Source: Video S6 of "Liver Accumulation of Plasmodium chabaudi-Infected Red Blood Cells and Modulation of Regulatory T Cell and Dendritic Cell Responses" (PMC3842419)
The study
The authors infect mice with the blood-stage malaria parasite Plasmodium chabaudi chabaudi AS and use intravital microscopy, histology and flow cytometry to study infected red blood cells, regulatory T cells and dendritic cells in the liver.

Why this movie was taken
It is the non-infected control for the dendritic cell imaging. The mouse is a CD11c-YFP transgenic (B10.PL background), in which dendritic cells carry YFP (shown green). Rhodamine B-Dextran (red) was injected intravenously just before imaging to show the blood vessels. The left liver lobe of an anaesthetised mouse was exposed and filmed at 37°C on a spinning disk confocal with a 20X objective; each time point is a z-volume of 7 to 10 slices 2 µm apart. Single panel, with a printed clock running from 0.00 to 29.64 min over 77 frames (about 0.39 min per frame if evenly spaced). Each grid square is 20×20 µm; axis numbers reach about 360 along each side.

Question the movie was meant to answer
What do dendritic cells in a non-infected liver look like, and how do they behave over about 30 min in relation to the blood vessels?

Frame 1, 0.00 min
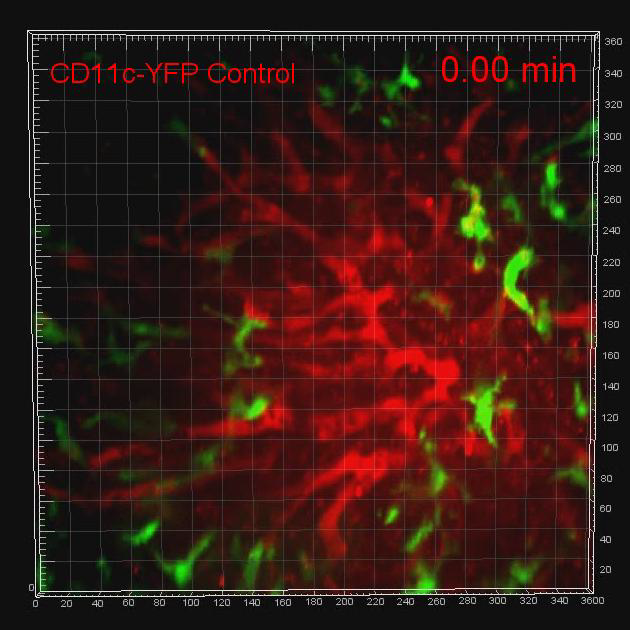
The liver lobule is a filter: portal and arterial blood percolates through sinusoids, lined by fenestrated endothelium and running between plates of hepatocytes, to a central vein. Here plasma carrying Rhodamine B-Dextran fills a branching network of narrow channels that converge on a broader, brighter vessel, probably near a venous outlet, although one frame cannot show flow direction. The unlabelled gaps between channels are mostly hepatocytes.

Dendritic cells, reported by CD11c-YFP, sample blood- and tissue-derived antigen; in steady-state liver they are generally immature and favour tolerance. CD11c is not exclusive to them, so some YFP cells may be macrophages, including those of the capsule, if the shallow volume reaches it.

At the start, this uninfected liver holds a few dozen scattered YFP cells, sparser among the converging sinusoids than around them. Some extend several processes, like the stellate cell beside the broad vessel; others are elongated, including a curved cell about 40 µm long that may be moulded to a vessel wall. One cell group overlaps dextran signal, which could mean uptake, or vessel contact or stacking in depth.

The control now asks whether these cells hold position, probe with their processes or crawl along vessels, giving a baseline for infection.

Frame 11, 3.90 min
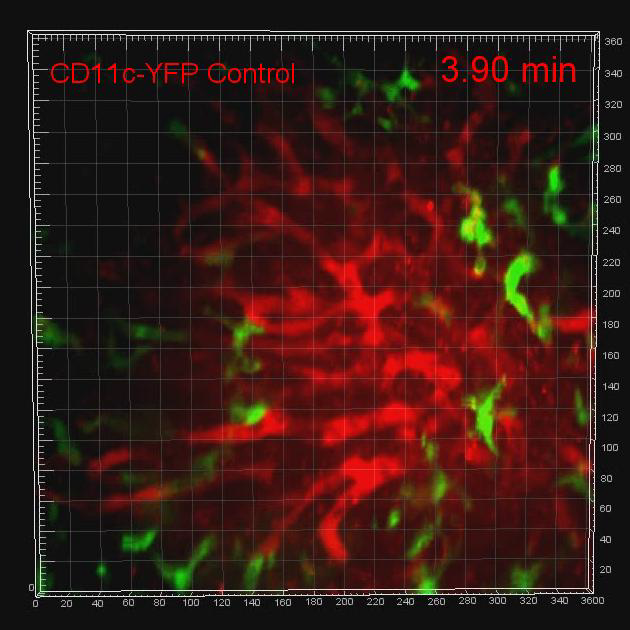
The YFP cells behave as resident sentinels, with bodies that stay put while at least one begins to reach out. Over nearly 4 min the stellate cell, the curved cell and most others move together by only 3-4 µm, as tissue drift would carry them, and keep their main processes. A lymphocyte crawling along sinusoids at about 10 µm/min, as reported for liver iNKT cells [PMC4438604], would have travelled roughly 40 µm.

In a YFP cell cluster at the network margin, far from the stellate cell, one cell sends a thin spur from the end of a short arm toward the nearest sinusoid. Its reach grows from about 18 to 21 µm by 3 min, while the spacing of neighbouring cells hardly changes. This looks like the start of actin-driven probing.

The mixed YFP-dextran group keeps its overlapping signal, which could be uptake, vessel association or stacking in depth. Dextran still fills the sinusoids. The broad vessel stays filled at its end near the stellate cell but becomes patchy along its length, which could reflect passing blood cells or a shift in depth; remodelling is unlikely on this timescale.

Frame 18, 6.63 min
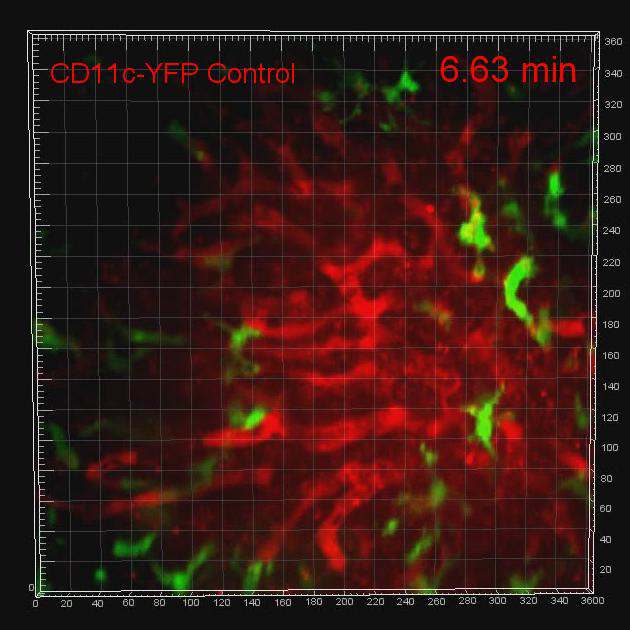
The YFP bodies remain anchored while two cells lengthen. The stellate, curved and mixed-signal cells keep their shapes within a shared drift of a further 3 µm or so. In the marginal cluster, the thin process continues toward the sinusoid and now reaches about 25 µm from its cell's centre. In the sparsely perfused region, an elongated cell stretches from about 22 to 25 µm and one end moves closer to a small rounded cell that stays in place, so tissue drift alone does not explain the change.

The vessel beside the stellate cell loses its plasma signal. The end of the bright arch dims at 4.68 min, refills by 5.46 min and is lost by 6.24 min, leaving a mottled outline. The neighbouring stellate cell stays bright and adjacent sinusoids stay filled. Blood cells that exclude dextran, perhaps packing a slow segment, would explain both the flicker and the residual outline, although nothing labels them and a local depth shift could contribute. A lumen that empties this easily looks more like a wide sinusoid, so the venous-outlet reading is less secure.

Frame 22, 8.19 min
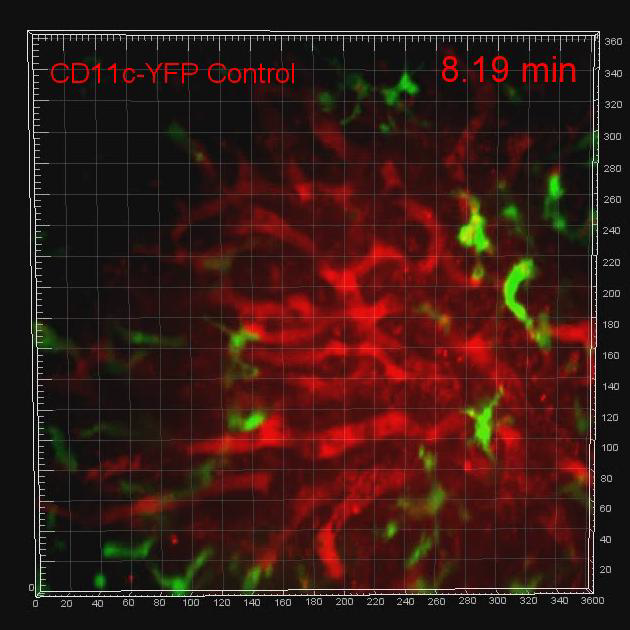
The YFP cells hold their ground with their bodies and explore with their edges. The stellate and curved cells keep their positions and main arms, and the mixed YFP-dextran group persists, so another 1.5 min passes without crawling. In the marginal cluster the thin process lengthens to about 27 µm, its tip closing on a dextran-filled sinusoid. The elongated cell at the sparsely perfused margin reaches several micrometres further at one blunt end and thins in the middle, while the small rounded cell next to it barely shifts sideways. That favours slow, probably actin-driven extension over whole-tissue movement, though an obliquely lying cell entering the imaged depth could mimic it.

Two YFP cells stay against the ends of dextran-filled channels, a location suited to sampling blood-borne material, but contact is not proof of uptake.

The sinusoid junction remains filled throughout. By the end, an oblique branch links it to neighbouring channels while a parallel channel fades. Endothelium is unlikely to rebuild a vessel in under a minute, so altered plasma filling, or a different depth of the same network, is more plausible than remodelling.

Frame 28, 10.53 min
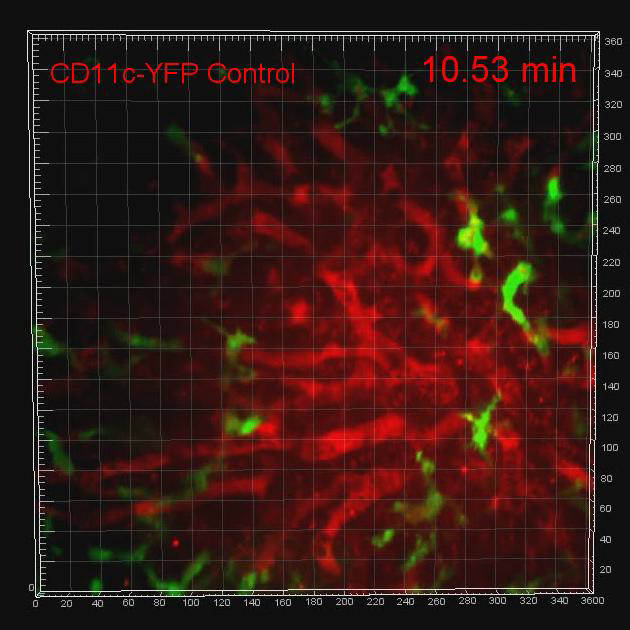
The YFP cells keep their bodies still while one completes a long reach toward a vessel. In the marginal cluster, the thin process grows to about 30 µm from its cell's centre and its tip comes beside a dextran-filled sinusoid. It has advanced at roughly 1.3 µm/min since early in the recording, while neighbouring cells keep their spacing to within 2 µm, so tissue stretch or drift cannot account for it. This is the behaviour expected of an antigen-presenting cell probing a vessel, though projection cannot show whether it touches or crosses the wall. A second cell in the cluster also pushes out a fine arm of about 12 µm.

The elongated cell at the sparsely perfused margin stretches to about 36 µm by 9.4 min, its blunt end drawing level with the rounded neighbour, which shifts only about 3 µm. Extension, or an early step of crawling, fits this best, but the cell then dims, so a change in depth remains possible.

The stellate cell keeps its arms although its body looks slimmer, and the mixed group stays put. At the sinusoid junction the oblique trunk stays filled while a curved branch fades and a wide channel becomes more continuous. Mixed gains and losses point to local plasma redistribution or depth, not a general loss of filling.

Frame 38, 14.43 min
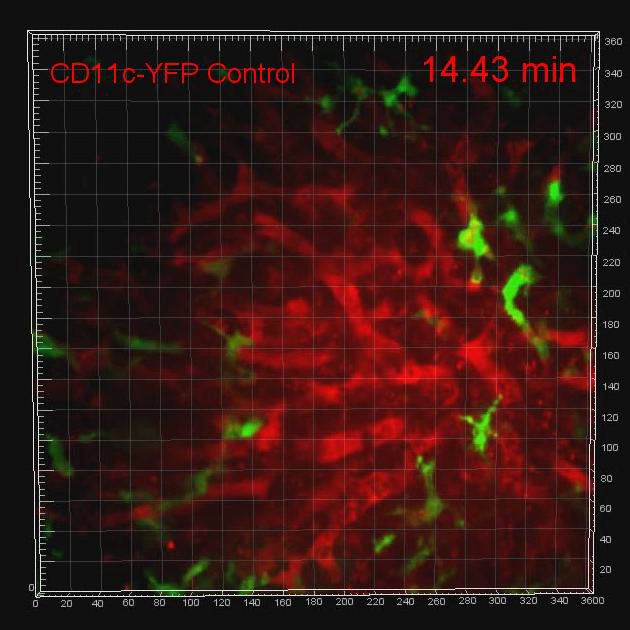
The YFP cells now explore with arms from fixed bodies. In the marginal cluster, the long process stops lengthening at about 30 µm, and its tip bends from running alongside the sinusoid to pointing into its edge by about 13 min, where it overlaps dextran in projection. That places a dendrite against a vessel, although neither wall crossing nor uptake can be resolved. The neighbouring cell's fine arm changes shape at about 13 µm long, so probing is not limited to one cell.

The stellate cell, by contrast, keeps its body and its longest arm almost unchanged, and the curved cell and mixed YFP-dextran group stay put. In the dimmer cell group below the stellate cell, a neck joining its two parts becomes clearer and persists; this could be a process filling out or a small depth shift.

A branched sinusoid beside the stellate cell's long arm brightens by about 11.7 min and stays bright, placing that arm near circulating plasma, at least in projection. The wide channel breaks into patches and the curved channel below it turns mottled. Blood cells exclude dextran, so passing or lodged cells probably contribute to the dark gaps, with changing depth explaining part.

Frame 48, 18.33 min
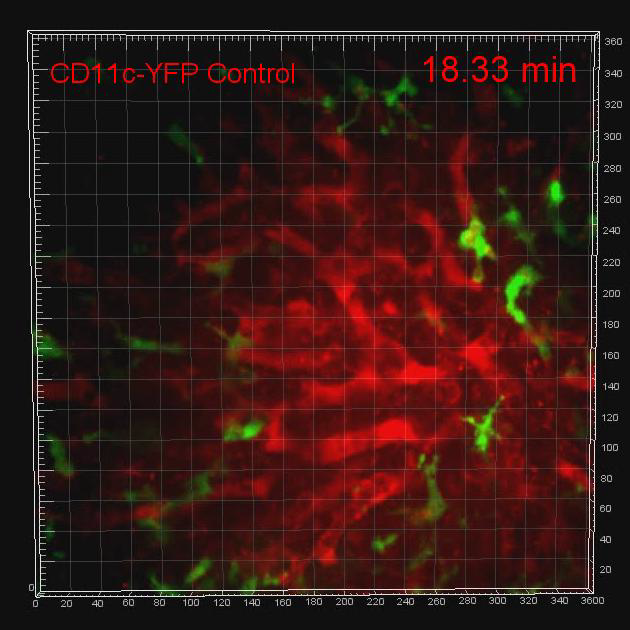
The YFP cells hold their sites at 18 min, and the marginal cluster keeps probing. The long process keeps its tip at the sinusoid edge for these 4 min, its length steady near 30 µm, as if it had arrived rather than passed by. The neighbouring cell's fine arm kinks, straightens and lengthens to about 16-17 µm. The stellate cell, with its long arm beside the branched sinusoid, and the curved cell show no comparable motion, so activity differs among cells.

The blood compartment also changes. The wide channel near the dimmer group splits around a dark gap at 17.16 min, rejoins within about 0.4 min and is continuous by 18.33 min. Because the neighbouring YFP cells barely change, passing blood cells that exclude dextran explain these gaps better than shifting depth. The curved channel below fills smoothly, then shows dark patches rimmed by plasma, as expected if cells occupy its lumen.

A sinusoid leading to the mixed YFP-dextran group also brightens, strengthening the case for vessel association, but uptake remains unproven. Fading at the field's edge may still reflect depth.

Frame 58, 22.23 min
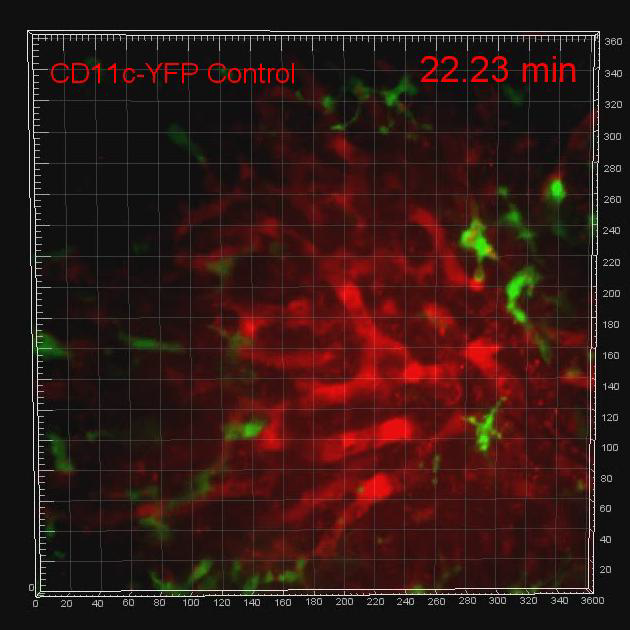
The marginal cluster gives the clearest probing so far, while the stellate, curved and mixed-signal cells hold position at 22 min. The long process keeps its length near 30 µm, but its tip thickens and then swings sideways along the sinusoid edge between about 20.5 and 22 min. The neighbouring cell's fine arm extends to about 20 µm, then its tip begins to curl. Such reversals of direction, with the cell bodies still, are active movement that a steady shift of the tissue would not produce, and suit repeated sampling of a vessel surface.

Below the stellate cell, the dimmer forked group fades where it stands between about 19.5 and 21 min, leaving a few beads of its upper end, and a small neighbour vanishes with it. Neither cell slides away, so the tissue there has probably shifted out of the imaged depth; crawling or death is less likely.

The wide channel turns patchy, then refills by 21.45 min, while the curved channel loses its dark gaps and fills smoothly at its upper end, again fitting passing blood cells. The sinusoid above the mixed group fades while its cells persist, so that association remains unproven.

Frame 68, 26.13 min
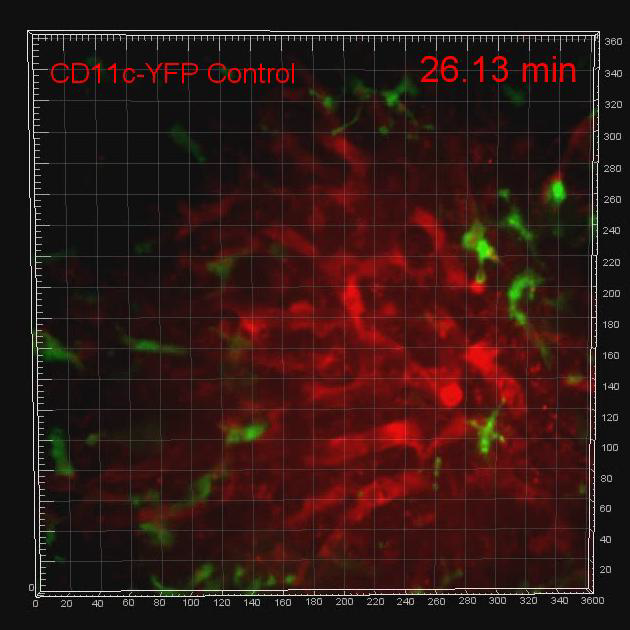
The YFP cells stay sessile past 26 min, but one pulls back a probe. In the marginal cluster, the fine arm curls its tip after 22 min, then shortens from about 20 to 10 µm by 26 min with its cell body still, completing an extension and retraction cycle. The long process beside it keeps its reach and shifts its tip along the sinusoid edge. The stellate, curved and mixed-signal cells hold their sites.

Near the stellate cell's long arm, a faint dextran rim fills abruptly to a smooth round body about 14 µm wide between 22.62 and 23.40 min, and it then stays bright. Relative to the stellate cell, it occupies the same place as the end of the broad vessel that lost its dextran around 6 min. Refilling of that lumen, perhaps when a blocking cell moved on, is therefore the likeliest cause; return of the vessel to the imaged depth is also possible. A damaged cell or bleb is less likely. The stellate cell neither reaches toward it nor retracts.

Meanwhile, the trunk's curved branch fades and its link to the round body is lost by 26.13 min. The wide channel dims, then partly refills, consistent with uneven plasma filling.

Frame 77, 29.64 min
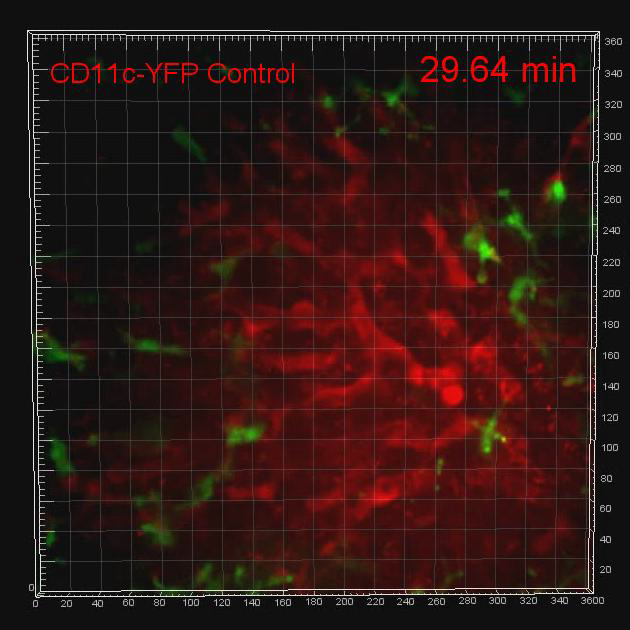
The YFP cells finish the half hour as sessile sentinels, with probing still under way in the marginal cluster. The fine arm there is down to a stub by about 27 min, and a short one reappears by 29 min. The neighbouring long process bends its tip back toward the sinusoid edge it reached earlier. The stellate cell, the curved cell and the mixed YFP-dextran group hold their sites; their fainter arms and tails are as likely depth or bleaching as retraction. Within this volume, the uninfected baseline is therefore stable residence with active dendrite movement in some cells.

The vessels keep changing. The trunk's link to the round body returns from 26.52 min and is continuous by 28.08 min, while the wide channel fades by 27.30 min. The body shows a dark centre at 28.86 min, then refills by 29.64 min. This favours a plasma-filled sinusoid bend or cross-section, briefly holding a blood cell, over a permeable damaged cell.

The dextran spot at the mixed group's lower tip, already joined to a sinusoid, loses its separate outline after about 27.3 min and leaves the YFP tip behind. It was probably plasma in the vessel's end, so vessel association gains support, while uptake remains unproven.

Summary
Liver sinusoids carry blood past hepatocytes, giving resident antigen-presenting cells access to circulating material. In this uninfected liver, CD11c-YFP cells acted as sentinels with stationary bodies, and some probed with moving processes. At 0.00 min, a few dozen stellate, elongated and compact cells lay mostly around a converging sinusoid network. Through 29.64 min, most trackable cells kept their places relative to one another while drifting together by about 6-16 µm, chiefly in the first 14 min, as expected of tissue movement.

In a marginal cluster, one cell grew a thin process from about 18 to 30 µm between 1.5 and 11 min, roughly 1.3 µm/min, then kept its moving tip at a sinusoid edge. Its neighbour extended an arm to about 20 µm by 21.6 min and retracted it to a stub by about 27 min. The stellate cell kept its site and thinned; the dimmer group below it faded in place between about 19.5 and 21 min, probably leaving the imaged depth.

Dextran filling varied throughout. Dark gaps opened and closed in a wide channel around 17-18 min, consistent with passing blood cells. A vessel end beside the stellate cell lost its dextran by 6.24 min, and a round dextran-filled body appeared at the same tissue site by 23.40 min. Shifting depth probably explains many other changes.

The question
Dendritic cells in this uninfected liver, as reported by CD11c-YFP, are scattered and varied in shape. Their bodies show no sustained crawling over half an hour, but at least two extend, bend or retract dendrites beside dextran-filled sinusoids. Neighbouring cells keep their spacing to within about 2 µm while these processes move, so drift cannot account for it. An elongated cell at the sparsely perfused margin also stretched from about 22 to 36 µm before dimming, perhaps extension or early crawling.

The movie answers clearly for residence and for probing in that cluster, and only partly for the rest. Depth shifts may hide probing elsewhere, and projection cannot place a tip inside, against or outside a vessel, or show antigen uptake. In another study about 80% of liver CD11c-YFP cells were dendritic cells [PMC9330531], so some here may be macrophages. One field from one animal gives no comparison with infection.

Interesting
1. A dendrite reaches a sinusoid and stays there while its tip keeps moving (from about 11 min), as its neighbour's arm extends and retracts. Sampling of blood or the vessel wall is a plausible purpose, but these could also be capsular macrophages, which show sampling behaviour [PMC7527534]. Confidence in the movement is high, in its purpose low. Endothelial and F4/80 labelling, with a particulate blood-borne antigen, would test it.

2. A round dextran-filled body about 14 µm wide appears by 23.40 min where a vessel end had lost its dextran by 6.24 min, and briefly shows a dark centre at 28.86 min. A sinusoid lumen blocked by blood cells and then refilled fits best; a depth change is the main alternative. Confidence is moderate. Labelled blood cells and faster, deeper volumes would separate these.

3. YFP cells are sparse in the converging network and commoner around it. In cleared livers CD11c-YFP cells favour the lobule boundary, with only 18% within 120 µm of the central vein [PMC9330531], so this could be a pericentral zone; a capsular population at tilted margins could look similar. Confidence in the pattern is moderate, in its cause low. Zonation markers with deep imaging would tell.

